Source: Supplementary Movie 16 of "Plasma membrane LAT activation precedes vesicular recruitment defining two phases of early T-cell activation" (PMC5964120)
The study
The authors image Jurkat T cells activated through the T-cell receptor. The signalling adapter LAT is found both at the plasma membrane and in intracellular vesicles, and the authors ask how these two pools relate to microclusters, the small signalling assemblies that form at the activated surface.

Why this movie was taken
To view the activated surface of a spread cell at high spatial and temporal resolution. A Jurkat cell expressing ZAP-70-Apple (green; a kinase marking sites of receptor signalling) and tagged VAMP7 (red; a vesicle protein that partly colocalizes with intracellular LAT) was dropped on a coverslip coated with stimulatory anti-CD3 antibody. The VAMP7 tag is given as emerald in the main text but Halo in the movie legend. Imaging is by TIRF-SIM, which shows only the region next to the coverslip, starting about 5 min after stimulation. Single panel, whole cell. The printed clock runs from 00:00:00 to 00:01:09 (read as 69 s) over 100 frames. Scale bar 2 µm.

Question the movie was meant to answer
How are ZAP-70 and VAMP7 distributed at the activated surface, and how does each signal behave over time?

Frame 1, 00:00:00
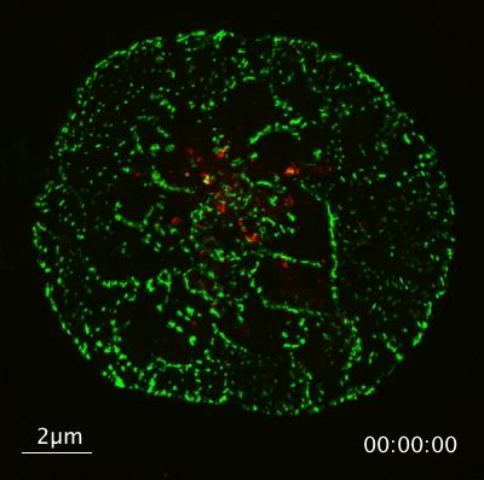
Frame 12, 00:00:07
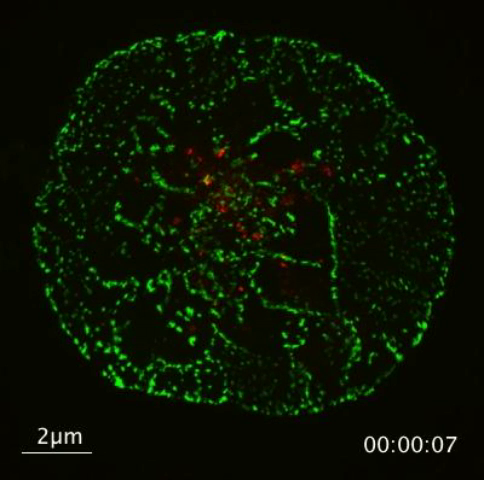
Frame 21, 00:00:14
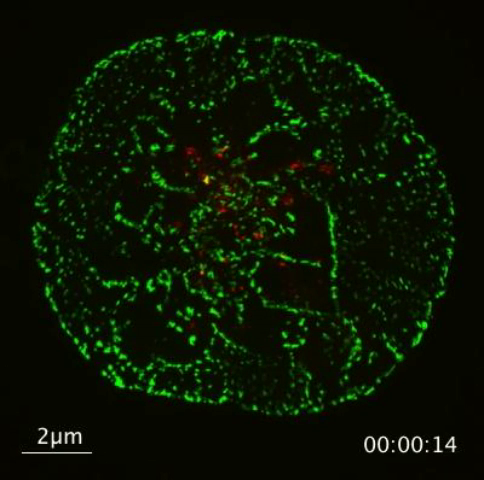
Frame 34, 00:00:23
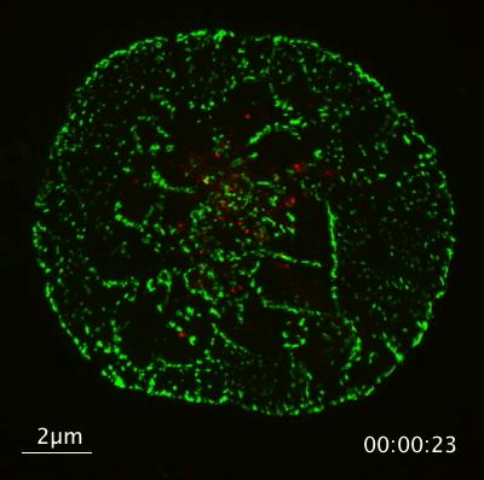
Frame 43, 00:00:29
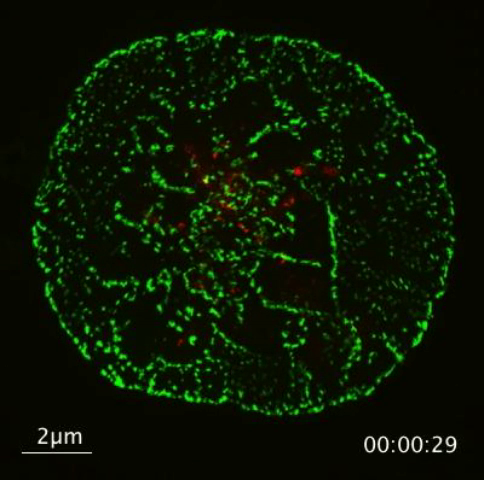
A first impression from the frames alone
VAMP7 signal stays within one small neighbourhood of receptor sites for most of the movie. A faint VAMP7 spot lies between these puncta at the start, brightens and moves outward at 14-23 s, flares at 34 s, reappears faintly nearer the centre, lies on the upper end of the comma at 51-53 s, beside its lower end at 60-64 s and on that end at 66-68 s. The surrounding large ZAP-70-poor area is mostly free of VAMP7. This looks like confined hopping or repeated return around a few fixed receptor sites, rather than one dock or one passing run. It could be one vesicle, several vesicles, or a microtubule end that keeps delivering to the same place.

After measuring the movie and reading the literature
Vesicle signal lingers near one receptor patch
A vesicle signal lingers for about a minute around one small group of receptor-signalling spots, but the authors already show vesicle movement at this spot, similar lingering occurs at several other places in the same cell, and my tests give no sign that receptor spots in general hold the vesicles there.

First, what failed. The idea that receptor spots hold or attract the vesicle is not supported. At this site VAMP7 peaks lie on ZAP-70 in 20% of unique frames, against 15% when the track is shifted nearby (p=0.29) and 7% when rotated round the cell (p=0.12). Across the 12 persistent VAMP7 sites outside the cell centre, 5 exceed their shifted null (paired p=0.85); two do so individually, uncorrected. Acute nocodazole, a tubule label in this cell and 3D tracking could not be tested.

The description itself holds for one site in one cell. After green contamination is removed, VAMP7 is above threshold in 48 of 50 unique frames in a 1.5 by 1.2 µm neighbourhood. It starts between the puncta, moves outward, peaks at frames 30-36, sits left of the comma-shaped cluster to frame 51, is back between the puncta from frame 52, lies on the comma at 74-84, below it at 87-93 and on its lower end at the close. Drift, bleaching and saturation do not explain it.

It is not special. Most non-overlapping boxes at this radius are nearly empty, but 3 of 17 are occupied in at least 80% of unique frames, one fully occupied with only 1.9% ZAP-70 area; 8 of 12 persistent sites last 40 or more unique frames. A ZAP-free region also carries a diffuse haze. This partly meets the first reader's own refutation test.

More than one carrier is likely. At frames 56-63 a second maximum sits on the comma, at 22-28 against a 95th percentile of 10-12 for equally bright green spots, and Movie 18 opens with two red patches. An elongated single carrier is not excluded.

The authors already use this site. Movie 18 and Fig. 5c show the same comma (template match 0.89); the red pattern overlaps Movie 16 from about frame 56-61 and runs on. The vesicle then moves about half a micron to the lower right, returns and goes left, so any confinement is loose. The text describes paths between clusters, slowing and dwelling, and raises confinement zones and hotspots.

Best reading: ordinary VAMP7 vesicle traffic with slow, reversible local movement. Microtubules are a reasonable but untested cause here; in one other cell VAMP7 peaks sit slightly above nearby tubule signal, and the paper shows tracks on tubules. What remains new is the earlier 40 s at this site and a site-level test that does not favour attraction.

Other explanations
1. Receptor clusters themselves hold the vesicle. Against: at this site peaks lie on ZAP-70 in 20% of unique frames versus 15% after local shift (p=0.29) and 7% after rotation (p=0.12). Across 12 persistent sites only 5 exceed their shifted null (paired p=0.85), and only 3 for within 0.1 µm (p=0.30). For: 2 of 12 sites exceed it individually (p=0.01 and 0.008, uncorrected), and the comma is occupied in frames 74-84 and 96-100. My peak-on-mask test is stricter than the authors' segment-touch measure. About 10%.
2. A microtubule end repeatedly delivering here. For: in Movie 21 (1 other cell) EMTB is slightly higher at VAMP7 peaks than nearby, 70.1 vs 61.4 (p=0.02); the paper shows tubule tracks. Against: small effect, other cell, no tubule label at this site. As specific end-delivery about 15%, untested.
3. Unrelated vesicles crossing by chance. For: the jump and coexisting maxima. Against: near-continuous occupancy while most boxes are nearly empty. About 10%.
4. Bleed-through or compression. Against: the like-bright green control and signal off green spots. Under 3%.
Rivals 1-3 overlap with the favoured account, so the numbers are not exclusive.

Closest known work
PMC5964120 (source; passages opened) is nearest: same cell, same site, same claim of vesicles moving among and dwelling at ZAP-70 clusters. Left as new: only the earlier 40 s at this site, a coexisting second signal, and a site-level shift test that does not support attraction.
PMC7870797 (passages opened): review; vesicles interact dynamically with microclusters by docking, fusion or kiss-and-run; no site-level return in passages read.
PMC7916135 (passages opened): TIRF at 5 s per frame of LAT with VAMP7, GMAP210 or Rab6 at activation sites; recruitment, not local return.
PMC6599081, PMC6336795 (search abstracts only): VAMP7-vesicle delivery by GMAP210; TIRF-SIM of ZAP-70 and LAT domains.

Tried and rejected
Went against the finding: shifted and rotated tracks at this site; 12-site shift test, 5 of 12 above null, p=0.85; lingering not special to this site, 8 of 12 sites last 40 or more unique frames; VAMP7 also in ZAP-poor ground: the box at (309,167) top-left is occupied in 50/50 unique frames with 1.9% ZAP-70 area, and the ZAP-free region at (300,285) has mean residual 6.9 vs 4.9 here, though diffuse (median peak 14 vs 36). Occupancy hardly tracks ZAP-70 area across overlapping boxes (r=0.13).
Not usable: raw red; green-channel time matching; Movie 21 Grb2 association (31.4 vs 8.3 at shifted positions), because red was not corrected for a green contribution of about 0.24; exact speeds, since one Movie 18 frame (1.0 s) matches about one unique Movie 16 frame (1.4 s), so the clocks may disagree.
Cannot be run: raw-data and 3D tracking, acute nocodazole, tubule label in this cell.
Correction to my first report: it said two of three other-site movies repeat this; that was by eye and is withdrawn.

